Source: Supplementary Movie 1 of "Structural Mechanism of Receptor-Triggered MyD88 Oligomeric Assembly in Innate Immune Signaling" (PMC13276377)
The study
The authors examine how the TIR domain of human MyD88 (residues 153–296, purified from E. coli) assembles with itself and interacts with receptor TIR domains, using electron microscopy, high-speed atomic force microscopy (HS-AFM), turbidity and cell-based assays.

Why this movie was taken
To follow a single ring-shaped assembly of wild-type TIR domain over time in buffer. There are no cells and no fluorescent label; the movie's description mentions no added receptor protein. For HS-AFM, protein was adsorbed on mica, rinsed, and scanned in tapping mode at room temperature; tip force is estimated at about 20–30 pN. Colour shows surface height: brighter is taller, dark is the background surface. Single panel with black side borders. Scan area 60 × 60 nm, 120 × 120 pixels, 600 ms per image; scale bar 20 nm. The printed clock runs from 0 s to 1198.8 s; many file frames are repeats. Images in the study were drift-corrected and smoothed.

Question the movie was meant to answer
Does the shape or height of the ring change during scanning, and if so, where along it and in which direction?

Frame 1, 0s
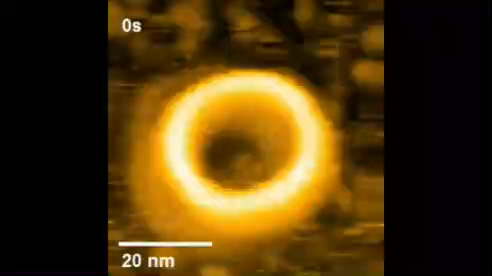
The system is a closed ring built only from MyD88 TIR domains, lying on mica in buffer. In cells, MyD88 links activated Toll-like and IL-1 receptors to inflammatory signalling: its TIR domain binds receptor TIR domains, while its death domain, missing from this construct, recruits IRAK kinases into the Myddosome. In crystals nucleated by the adaptor MAL, MyD88 TIR domains form two offset parallel strands, head-to-tail within each strand, that pack side by side into sheets (PMC8110528). A ring could form if such a strand curves and closes, though this image cannot resolve subunits or their contacts. With no receptor described and no energy source expected, any change should reflect subunits binding, leaving or shifting, or the tip pushing on them.

At 0 s the ring is complete. Its tall rim runs unbroken around a lumen, slightly oval at about 26 by 29 nm from crest to crest, and no gap marks an open end. Rim height looks nearly even, close to the top of the height scale, where modest differences would be hard to see. The lumen is uneven, deepest toward the lower left, and a lower skirt flanks the rim outside at the left and bottom; these may be protein or partly tip broadening. Low material nearby is perhaps loose TIR protein. The experiment now asks whether this wall holds, grows or loses height, and where.

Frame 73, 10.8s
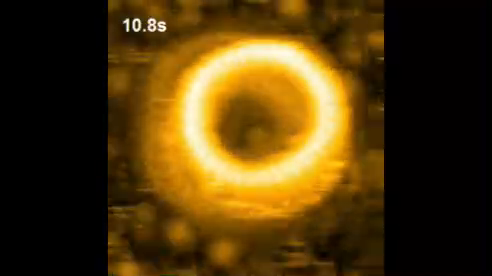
The MyD88 TIR ring holds together over these first 10.8 s, with no sign of subunits joining or leaving the wall. Its rim stays closed, with similar height all round and a crest-to-crest diameter still about 26–29 nm, so the contacts between domains appear to withstand repeated tapping on this timescale. Brief exchange of single subunits could still go unnoticed. The whole ring shifts by about 7 nm, but neighbouring low particles move the same way, which points to residual drift rather than the ring sliding on mica.

The deep area in the lumen and the low bump beside it persist, changing only slightly. The outer skirt also stays on the same sides, which fits either attached protein or a constant tip shape. At 10.8 s its lower-right part becomes streaked and patchily higher. Loosely held TIR protein may be moving between scan lines there, or the tip may be tracking that slope poorly; one image cannot establish growth.

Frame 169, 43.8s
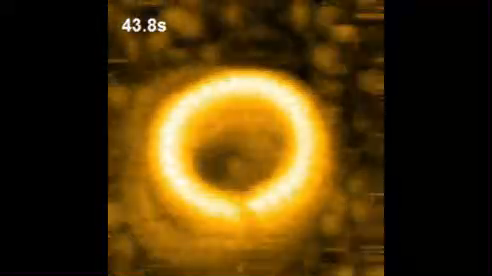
The TIR ring shows its first weak point: at 43.8 s a narrow notch cuts the lower wall, which was still continuous at 41.4 s. The notch is about 2 nm wide at the crest and does not drop to the mica level. It crosses the wall obliquely from the lumen outward rather than following a scan line, which favours a real local loss of height over one bad line. The rest of the rim stays tall and keeps its curvature, with a diameter still about 27–30 nm, so the contacts elsewhere hold. Probably one interface between neighbouring domains gave way, or a subunit left or was pushed down; broadening by the tip would make a missing domain look narrower. Spontaneous dissociation and tapping force are both possible triggers.

The outer skirt is also smaller in this image. Around 27.6 s it had looked like an offset echo of the rim, which favours a tip-shape effect over attached protein. A sharper tip could also expose a pre-existing weak point, so only persistence or widening would show a lasting break. The upper-right lumen ledge rises around 31.8 s and then recedes, giving no evidence of lasting growth.

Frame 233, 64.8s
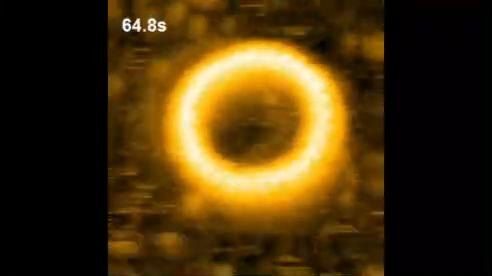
The MyD88 TIR ring closes its notch at once: the lower wall is whole again at 46.2 s and looks unbroken in the sampled images up to 64.8 s, so the gap at 43.8 s appears in only one of them. If the break was real, the wall healed within about 2.4 s: the separated domains may have re-docked, or a free TIR domain may have filled the site, with the neighbouring contacts holding the curvature. Domains pressed down by the tip and springing back would look the same, and a single notch cannot separate these. The ring keeps its size, about 27 by 30 nm between crests, with no lasting loss of height.

At 55.2 s, raised bands appear inside the upper wall and outside the lower wall, displaced the same way from the rim, and are gone by 57.6 s. That strengthens the tip-echo reading of the skirt and lumen ledge over growth of a second protein layer.

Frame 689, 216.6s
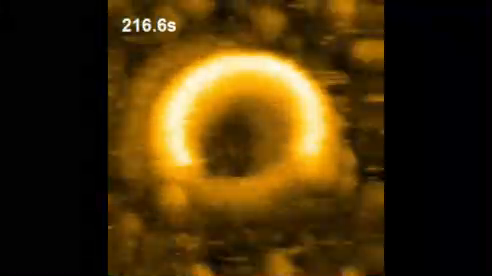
The MyD88 TIR ring breaks open, first briefly and then for good. Between 181.2 and 186 s a notch forms in its left wall, widens to about 4 nm at 183.6 s, narrows and is gone by 188.4 s. Because it is present in three successive sampled images, a momentary scan error is unlikely: the wall can lose and restore height at an internal site within seconds.

The lasting breach starts elsewhere. The wall is closed at 209.4 s; at 211.8 s a gap of about 50° has opened at the lower right; by 214.2 s the loss has run clockwise along the whole lower wall to the left side, some 25 nm in 2.4 s. By 216.6 s part of the left side stands tall again, so the tall arc covers roughly 60–65% of the circumference. The right-hand end hardly moves meanwhile. This fits spread from a break, with neighbours released or tipped over once a contact is missing, and one end already far more labile than the other.

A lower ridge still follows the wall's original path across the gap. This suggests a layered wall: TIR domains in the upper tier probably detached while those on the mica stayed, though collapse of whole subunits would look similar. Tapping may have helped. The lower-looking rim at 190.8 s was uniform and recovered, so it was probably not early disassembly.

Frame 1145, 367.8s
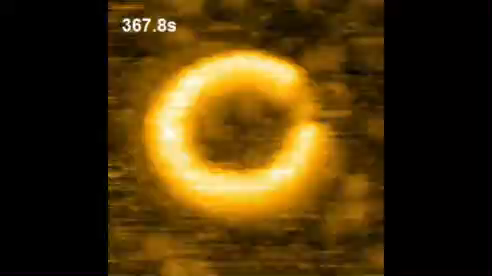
The TIR ring now behaves differently at the two ends of its tall arc, so its gap travels counter-clockwise. The right-hand end only retreats, and does so in steps: about five losses of 10–20° (roughly 2.5–5 nm) separated by pauses of some 15–30 s, 60° in all, with none regained. Each step would suit one or a few TIR domains leaving. The other end advances overall by about 150°, but fitfully. It swings back and forth along the bottom wall until about 293 s, jumps some 40° by 295.8 s, falls back by about 30–50° at 316.8–324 s, then recovers and reaches the right side by 348 s. The gap narrows from about 130° to 40–45°. A scanning fault cannot explain this persistent, moving break.

Probably TIR domains are gained and lost readily at one end and mainly lost at the other, as expected if head-to-tail packing makes the ends unequal. In other work, MyD88 TIR crystals seeded with MAL often grew from one end only (PMC8110528). The movement resembles treadmilling, though known treadmilling filaments such as actin consume nucleotide, and no energy source is described here. Rotation of the arc alone would not lengthen it.

A ridge persists where height was lost, supporting a basal layer that may template regrowth. At 286.2 s a gap of about 4 nm also opens in the upper-left wall, far from both ends, and is filled by 288.6 s, so internal sites can still drop and recover.

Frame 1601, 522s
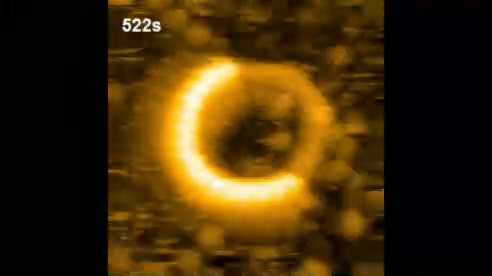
The TIR ring switches from closing its gap to net loss, mostly at the end that had been retreating. That end, at the upper right, holds still for about two minutes, then from 471 s loses height in large steps, about 20–25° at a time and roughly 60° in all, to the top of the ring by about 502 s. The other end is reversible rather than simply shrinking: it drops about 25° around 438–443 s, recovers at 445–454 s, drops again, recovers briefly at 480 and 484.8 s, then falls much further at 513–520 s. At 522 s the gap has widened from about 40° to 150°. Rotation cannot explain an arc that shortens.

Upper-tier TIR domains are probably leaving faster than they are replaced. Loss occurs at both ends, but renewed height only at one, so the unequal-ends view survives. The strong tip echo at 445.2 s is followed by some 24 s without loss at the upper end, which argues against it as an immediate trigger.

Two short-lived notches cut the tall wall away from its ends, at the bottom at 426.6 s and the lower left at 480 s; each is gone in the next sampled image. A continuous low ridge closes the circle beneath the gap, including where height was regained and lost again, which strengthens the case for a more stable basal layer. Small particles in the lumen and to the right might be released protein, but their origin is not seen.

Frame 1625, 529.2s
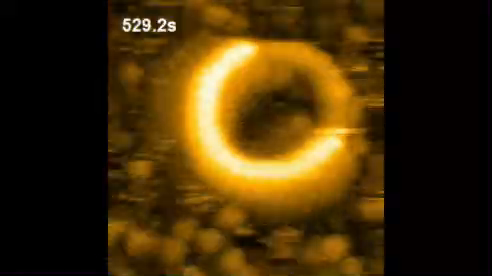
The TIR ring's net loss stalls as its reversible end, now at the lower right, regains height. Within 2.4 s this end advances roughly 35–40° counter-clockwise over the low ridge. It then gives back about 10° and holds to 529.2 s, so the gap narrows from about 155° to 130°. The upper end stays nearly still.

The two ends again differ, with regrowth at the same one and in the same direction as before. The advance spans about 9 nm, enough for a few TIR domains. They may have added in quick succession or as a small preformed piece, with the ridge serving as a guide. Collapsed subunits standing back up would look similar. The quick advance and partial retreat suggest weakly held terminal subunits.

A thin streak beside this end at 529.2 s could be a briefly bound domain or tip instability. The outer skirt lengthens with the arc, again favouring a tip-shape effect.

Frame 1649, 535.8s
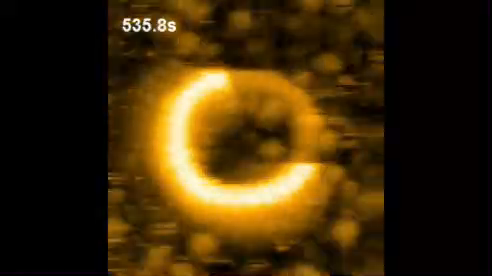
The TIR ring pauses over these 6.6 s, with neither end of its tall arc clearly gaining or losing subunits. The gap stays near 130° and both ends keep their places on the ring, varying by only a few degrees. The recent quick advance at the lower-right end has therefore left a segment that withstands several seconds of tapping, so the terminal subunits are probably held better than the partial retreat suggested.

The streak beside that end is gone by 531.6 s with no gain in arc length. If it was a TIR domain, it did not stay bound; tip instability remains the simpler reading.

The low ridge still closes the circle beneath the gap. Small particles lie in the lumen and against the ridge's outer side, possibly loose TIR domains, but none is seen joining the wall. The ring shifts about 8 nm together with neighbouring particles, so this is drift. Pauses between bursts suggest that exchange at the ends is intermittent.

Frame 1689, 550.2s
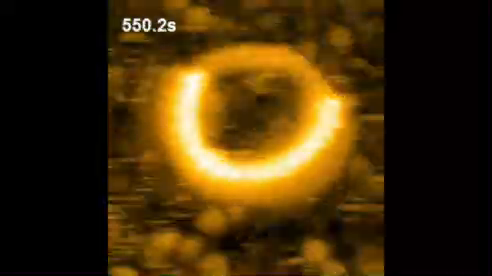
The TIR ring goes back to a travelling gap, losing height at its upper end and gaining at its lower-right end, now the right-hand end. By 538.2 s the upper end has dropped by about 40–45° (roughly 10 nm), and it then stays put. The other end also falls back about 25° at first, regains about 40° by 540.6 s, slips about 10°, then advances another 25–30° by 550.2 s. The gap briefly opens to about 200°, then narrows to about 140–145°, shifted counter-clockwise.

This direction repeats the earlier travel, which favours unequal ends: upper-tier TIR domains probably join and leave readily at one, while the other mainly loses them. Rotation would not explain the arc shortening and then lengthening. The near-simultaneous loss at both ends could reflect a harder tip contact. My inference that the terminal subunits were firmly held now looks wrong.

The low ridge survives every change, so regrowth over it still suits a basal template.

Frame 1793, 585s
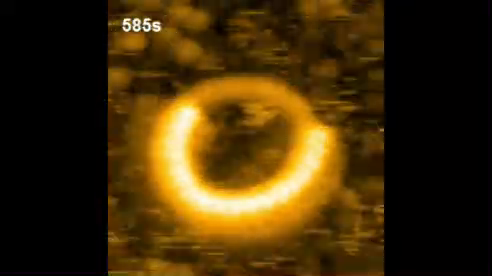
The TIR ring is now close to balance, with subunits probably coming and going at its right-hand end while the upper-left end holds. The right-hand end falls back about 10–15° by 556.8 s, recovers by 561.6 s, drops about 20° by 568.8 s, then regains its starting place stepwise by 580.2–585 s. The gap therefore swings between roughly 135° and 160° but ends where it began.

Each excursion covers about 3–6 nm, enough for one or two TIR domains. Reversible binding of terminal domains over the basal ridge fits this, though terminal domains pushed down by the tip and springing back would look similar. The steady opposite end argues against rotation and supports unequal ends. It also limits my travelling-gap account: loss at that end comes in bursts rather than continuously.

A patch of low material gathers in the upper lumen by 580.2–585 s, perhaps loose TIR protein, but none is seen joining the wall.

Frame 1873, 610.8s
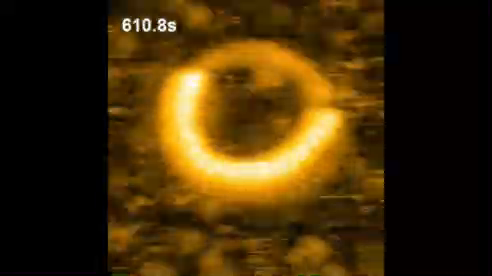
The TIR ring stays near balance, with small reversals only at its right-hand end, while the upper-left end keeps its place. The right-hand end drops about 10° by 594.6 s, regains it by 598.8 s, holds to 608.4 s, then drops about 10° again by 610.8 s, leaving a gap near 150° with no net travel since 585 s. Each step is about 2–3 nm, roughly one TIR domain, so a single weakly held terminal subunit may be leaving and rebinding, or being pressed down by the tip and rising again. One more reversal of this size is not yet lasting loss.

At 608.4 s the low ridge nearly fades into a streaky, raised background, then returns complete. This points to a momentary change in tip contact rather than loss of the basal layer, and that change could have provoked the drop that follows. The low patch in the upper lumen also survives, so it is probably adsorbed protein; it does not join the wall.

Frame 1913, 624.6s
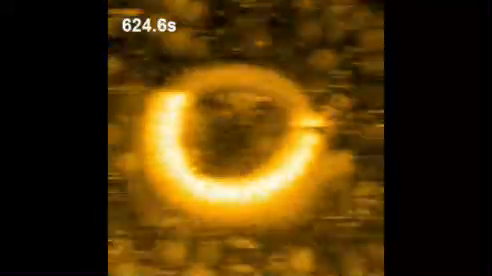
The TIR ring keeps exchanging height at its right-hand end, now faster and in both directions, while the upper-left end holds. The right-hand end falls back about 20° by 613.2 s, baring the low ridge, then overshoots its starting place by about 10° by 615.6–618 s. It drops about 10° by 619.8 s and regains it by 622.2 s. The gap thus swings between roughly 140° and 170° without lasting gain or loss.

At 624.6 s this end looks split: a tall sliver a few scan lines thick sits beyond the arc, across a narrow dark line. Since lines are recorded about 5 ms apart, a terminal domain probably left, rebound or was pressed down while the tip crossed it; a brief tip fault would look similar. So some exchanges may be faster than one 600 ms image, and my single-domain steps may average several events.

A particle appears in the lumen at 618 s and is gone by 619.8 s, so loose protein is probably mobile, but none is seen joining the wall.

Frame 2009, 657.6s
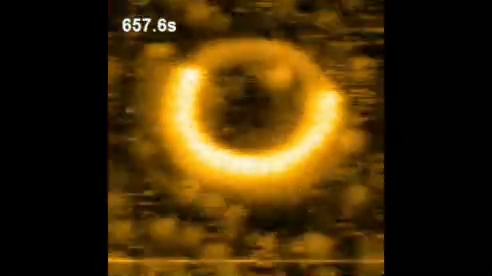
The TIR ring becomes calmer but not still: the right-hand end completes its split tip, then makes two small, brief losses while the upper-left end keeps its place. By 629.4 s the dark line behind the tall sliver is gone and the arc runs unbroken to about where the sliver stood. At 639 s this end is about 10° short, and at 650.4 s about 15–20° short, baring the low ridge; each time the height is back in the next sampled image, 2–3 s later. Between these dips the gap stays near 140–150°. The sliver therefore looks more like real protein than a tip fault, since its site fills and empties as before. One or two terminal TIR domains are probably still leaving and rebinding, or tilting under the tip, only less often.

The diffuse low material in the upper lumen gathers into a particle beside the inner side of the low ridge, clear and compact by 645.6 s. At about 6 nm wide, it could be one or a few TIR domains after tip broadening. It stays low and does not extend the wall, so lying close to the ridge is not enough for incorporation.

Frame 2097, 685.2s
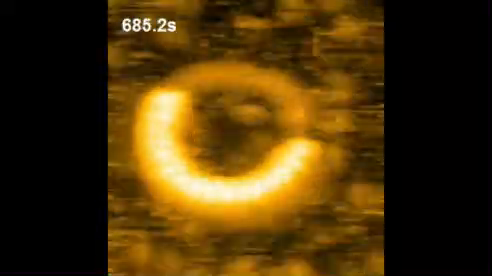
The right-hand end of the MyD88 TIR ring makes larger reversals again, losing and regaining a short segment while the upper-left end holds. By 660 s it has dropped about 25–30° (roughly 7 nm), baring the low ridge, and it stays down at 661.8 s. It is back in place by 664.2 s and holds in the sampled images to 681 s, then drops by 682.8 s and is some 20° short at 685.2 s, leaving a gap near 160°.

Both losses span a few domains, and the regrowth stops near its earlier position. A small group may unbind and be replaced up to a preferred site on the ridge, or the same domains may be pressed down and rise again. The left wall broadens at 671.4 and 685.2 s, probably through altered tip contact, but only the second coincides with loss, so broadening alone does not explain it.

The lumen particle loses its compact form and later lies away from the ridge, so it is probably loosely adsorbed protein.

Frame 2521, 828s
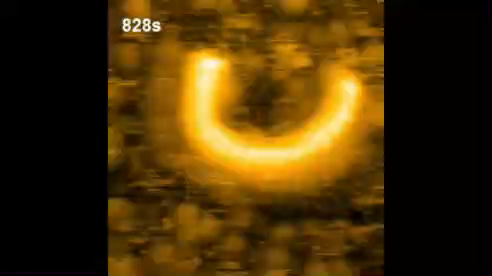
The TIR ring now loses its low ridge, so the closed circle becomes an open U-shaped arc. The ridge is whole at 708.6 s; at 711 s it has broken at the upper right, with its free end bending inward, and by 713.4 s the detached stretch is gone. The left-hand remnant then shortens from its free end over about a minute and is hard to see beyond about 790 s. The basal domains probably detached or were dislodged once their lateral contacts failed, perhaps with help from tapping, so the basal layer depends on its neighbours too.

The tall arc outlasts it. Its right-hand end recovers at 687.6 s, then from 692.4 to 753 s stays about 25–30° short with a low stub bared beyond it. By 757.8 s it stands tall over that stub again. It later drops a further time, about 20–25° at 818.4 s, baring the same stub, and is back by 828 s. So the ridge is lost only across the gap; a base probably survives under and just beyond the tall arc on the right. Growth over a surviving fragment suits a template, though the fragment itself may have risen. The end stops extending where ridge is missing, which hints that the ridge limits regrowth. The upper-left end stays put. The thinner crest at 828 s could reflect altered tip contact.

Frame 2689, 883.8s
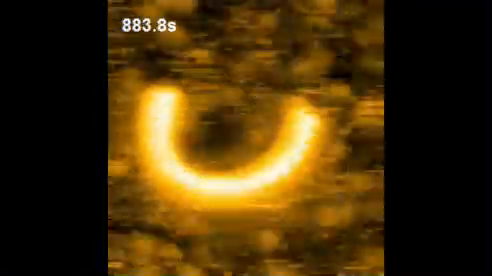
The TIR arc keeps its open U shape while its right-hand end loses and regains subunits, or has them pressed down. At 846.6 s that end drops about 10°, leaving a streaky remnant just beyond it, and has recovered by 855.6 s. A larger loss follows: by 865.2 s about 25–30° (roughly 7 nm, a few TIR domains) is gone, it stays missing for several seconds, and the arc is back near its starting length at 874.2 and 883.8 s. The upper-left end barely moves.

The larger loss uncovers the low stub beneath and slightly past the missing segment, and regrowth again stops near its limit. This supports a basal template at this end, although the same upper domains collapsing and rising would also fit.

A strong tip echo at 855.6 s comes with no shortening, so altered tip contact alone does not dislodge the end. The arms stand about 32 nm apart, only about 1 nm more than when the ridge was closed. Any relaxation after loss of the closing ridge is therefore slight, and drift could account for it.

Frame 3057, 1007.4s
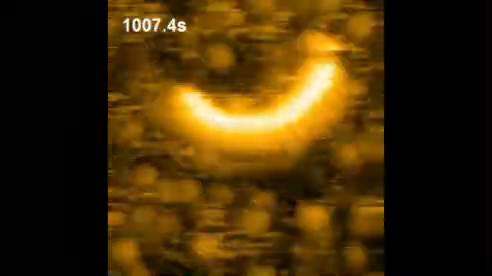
The long-stable upper-left end of the TIR arc now disassembles, leaving a shallow crescent. The loss is stepwise: the end is in place at 909.6 s, and by 912 s the left arm has lost about 6–7 nm; a second step of several nanometres follows by 925.8 s, then slower retreat. Overall the tall arc shortens from roughly 55 to 40 nm. A low stub remains beyond the left end from 912 to 925.8 s and is gone by 930.6 s, so the upper domains probably left first and the exposed basal domains followed within about 20 s. This end shows no regrowth.

The right-hand end stays reversible and cycles several times. It has lost some 8–10 nm at 897.6 s, at 916.2–921 s, through much of 955.8–976.8 s, and at 1000.2–1002.6 s. Each time a low stub is bared, and each time the height returns, by 904.8, 925.8, 986.4 and 1005 s. Regrowth where a base survives, but not where it vanished, supports the template idea, though tip pressing remains possible.

The left end's stability was only a long pause in its earlier counter-clockwise retreat. The flatter curve may be relaxation or drift.

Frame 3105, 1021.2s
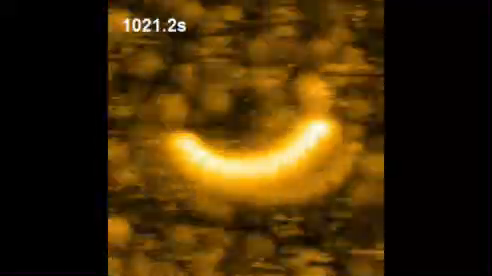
The right-hand end of the TIR arc now switches quickly between tall and low states, while the left end holds. It extends about 3 nm by 1009.8 s, loses roughly 7 nm by 1012.2 s and is back by 1014.6 s. By 1018.8 s about 10 nm is gone, and a third of that has returned by 1021.2 s. Each large change spans a few domains and takes 2.4 s or less.

Each large loss bares the same low stub along the ring's path, and regrowth stays within its reach. This strengthens the case for a surviving base that sets where upper domains can stand. Because the sample was rinsed, free protein is probably scarce, so repeated restoration of the same segment makes me give more weight to domains tilting or being pressed down and springing back. Rebinding from protein adsorbed nearby remains possible, but no particle is seen joining. The left end, with no stub beyond it, again fails to regrow.

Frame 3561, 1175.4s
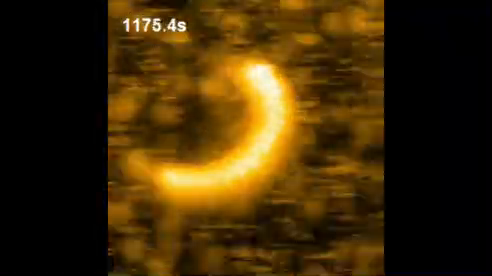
The TIR arc moves counter-clockwise again, with loss at its left end early and a large gain at its right-hand end later. Between 1026 and 1033.2 s the left end loses its upturned arm; a low stub lies beyond it at 1028.4 and 1033.2 s and is gone by 1038 s, repeating the order of upper domains first and base second. The right-hand end keeps cycling: it is short with a stub at 1028.4 and 1038 s, tall near 1060 s and short again through much of 1075–1122 s. The arc then averages only about 34 nm.

At 1123.8 s the right-hand end jumps about 10 nm within a single sampling interval, lifting the arc to about 46 nm, and this gain lasts. Soon after, by about 1130 s, the left end gives up a few nanometres more, and the arc settles near 42 nm. Upper-tier TIR domains have probably been added or restored at the right, as several at once or a collapsed segment standing up; rotation cannot lengthen an arc.

By 1143 s the right-hand end curls inward, apparently past its earlier limit where ridge was missing. Either growth does not need that ridge, which would weaken my template idea, or the arc has turned on the mica. The tighter curve may be elastic recovery or drift distortion. At 1175.4 s a low stub or particle touches the left end.

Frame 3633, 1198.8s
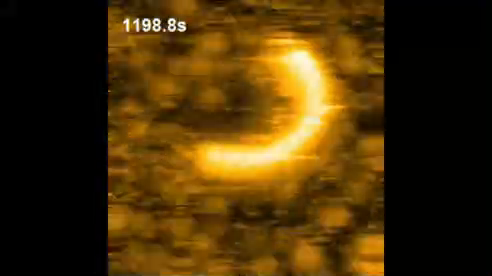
The TIR assembly ends the recording as an open crescent close to balance, with changes mainly at its right-hand end. The low stub beyond the left end, clear only at 1175.4 s, is gone by 1177.8 s; it may have been exposed basal domains leaving after the taller ones, as earlier on this side, or a passing particle. The left end shows no clear further retreat.

The right-hand end is still reversible. At 1180.2 s it extends several nanometres further inward as a thin, tapering tip, and by 1182.6 s that extension is gone. Otherwise it loses and partly regains about 2–3 nm: a low stub extends beyond it at 1177.8, 1182.6, 1189.2 and 1194 s, while at 1186.8 s the tip looks filled in. One or a few terminal domains may be unbinding and rebinding, or tilting under the tip. A base is therefore present past the earlier limit, whether newly added or carried there by rotation, which eases my doubt about the template idea.

The arc moves about 10 nm with little change in span, consistent with drift. Streaks across its wall at 1198.8 s suggest unstable tip contact rather than new breaks. About half the original circumference remains tall.

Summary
MyD88 TIR domains alone form this ring, presumably by binding one another head-to-tail and side by side, as in their crystals (PMC8110528), though single domains are not resolved. The wall stays closed until 209.4 s apart from short notches that heal, at the bottom at 43.8 s and on the left at 181.2–186 s. At 211.8 s it breaks at the lower right, and within 2.4 s the loss runs along the lower wall, leaving a low ridge that suggests two tiers. One end of the tall arc then gains height, with many reversals, while the other retreats in steps, so the gap travels counter-clockwise and narrows to about 40–45° by 367.8 s. From 471 s loss dominates, and the gap reaches 150° by 522 s. From about 550 to 909.6 s the upper-left end holds while the right-hand end repeatedly loses and regains a few domains' length. The ridge across the gap breaks at 711 s, leaving an open U. The left arm disassembles from 912 s, the right-hand end lengthens by about 10 nm at 1123.8 s, and a crescent covering about half the circumference remains at 1198.8 s. Domains may be leaving and binding, or collapsing and rising under the tip.

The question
Yes, both shape and height change, and the movie shows this clearly. The closed ring at 0 s is a crescent by 1198.8 s. After the breach at 211.8 s, lasting height changes occur at the two ends of the tall arc; notches elsewhere in the wall (43.8, 181.2–186, 286.2, 426.6 and 480 s) all recover within seconds. The dominant direction is counter-clockwise: the gap moves from the bottom (216.6 s) to the right (367.8 s) and then the top (585 s). The trailing end retreats in steps, some 260° in all, and never clearly regains height. The leading end gains overall but reverses often. The cause is answered only partly: without a height trace, a force series or labelled subunits, exchange, collapse and tip damage cannot be separated. In other work, HS-AFM imaging could break even a single streptavidin–biotin bond (PMC7496922), so a tip effect must be taken seriously.

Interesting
1. The two ends behave differently. The leading end loses and regains height, whereas the trailing end pauses and retreats, early on about 2.5–5 nm at a time. The difference persists as both ends travel around the ring, so scan direction is an unlikely cause. It could reflect polar TIR packing, since MAL-seeded MyD88 TIR crystals often grow from one end only (PMC8110528). I am fairly sure of the asymmetry here, less of its cause. Track many rings, varying scan direction, and test mutants of each TIR interface.

2. A low ridge outlasts the tall wall (585 s), and regrowth mostly follows it; the left end, once its base was gone, did not regrow. A basal layer may template the upper one. Confidence is moderate, because the late inward growth at the right-hand end complicates this. Measure step heights and compare with cryo-EM structures.

3. Height is repeatedly lost and restored within about 2–10 s, at the right-hand end and also at internal sites (183.6 s), although rinsing should leave little free protein. Domains may tilt and rise rather than exchange. Confidence is low. Vary tip force, and compare extensive washing with added TIR domain carrying a height tag.

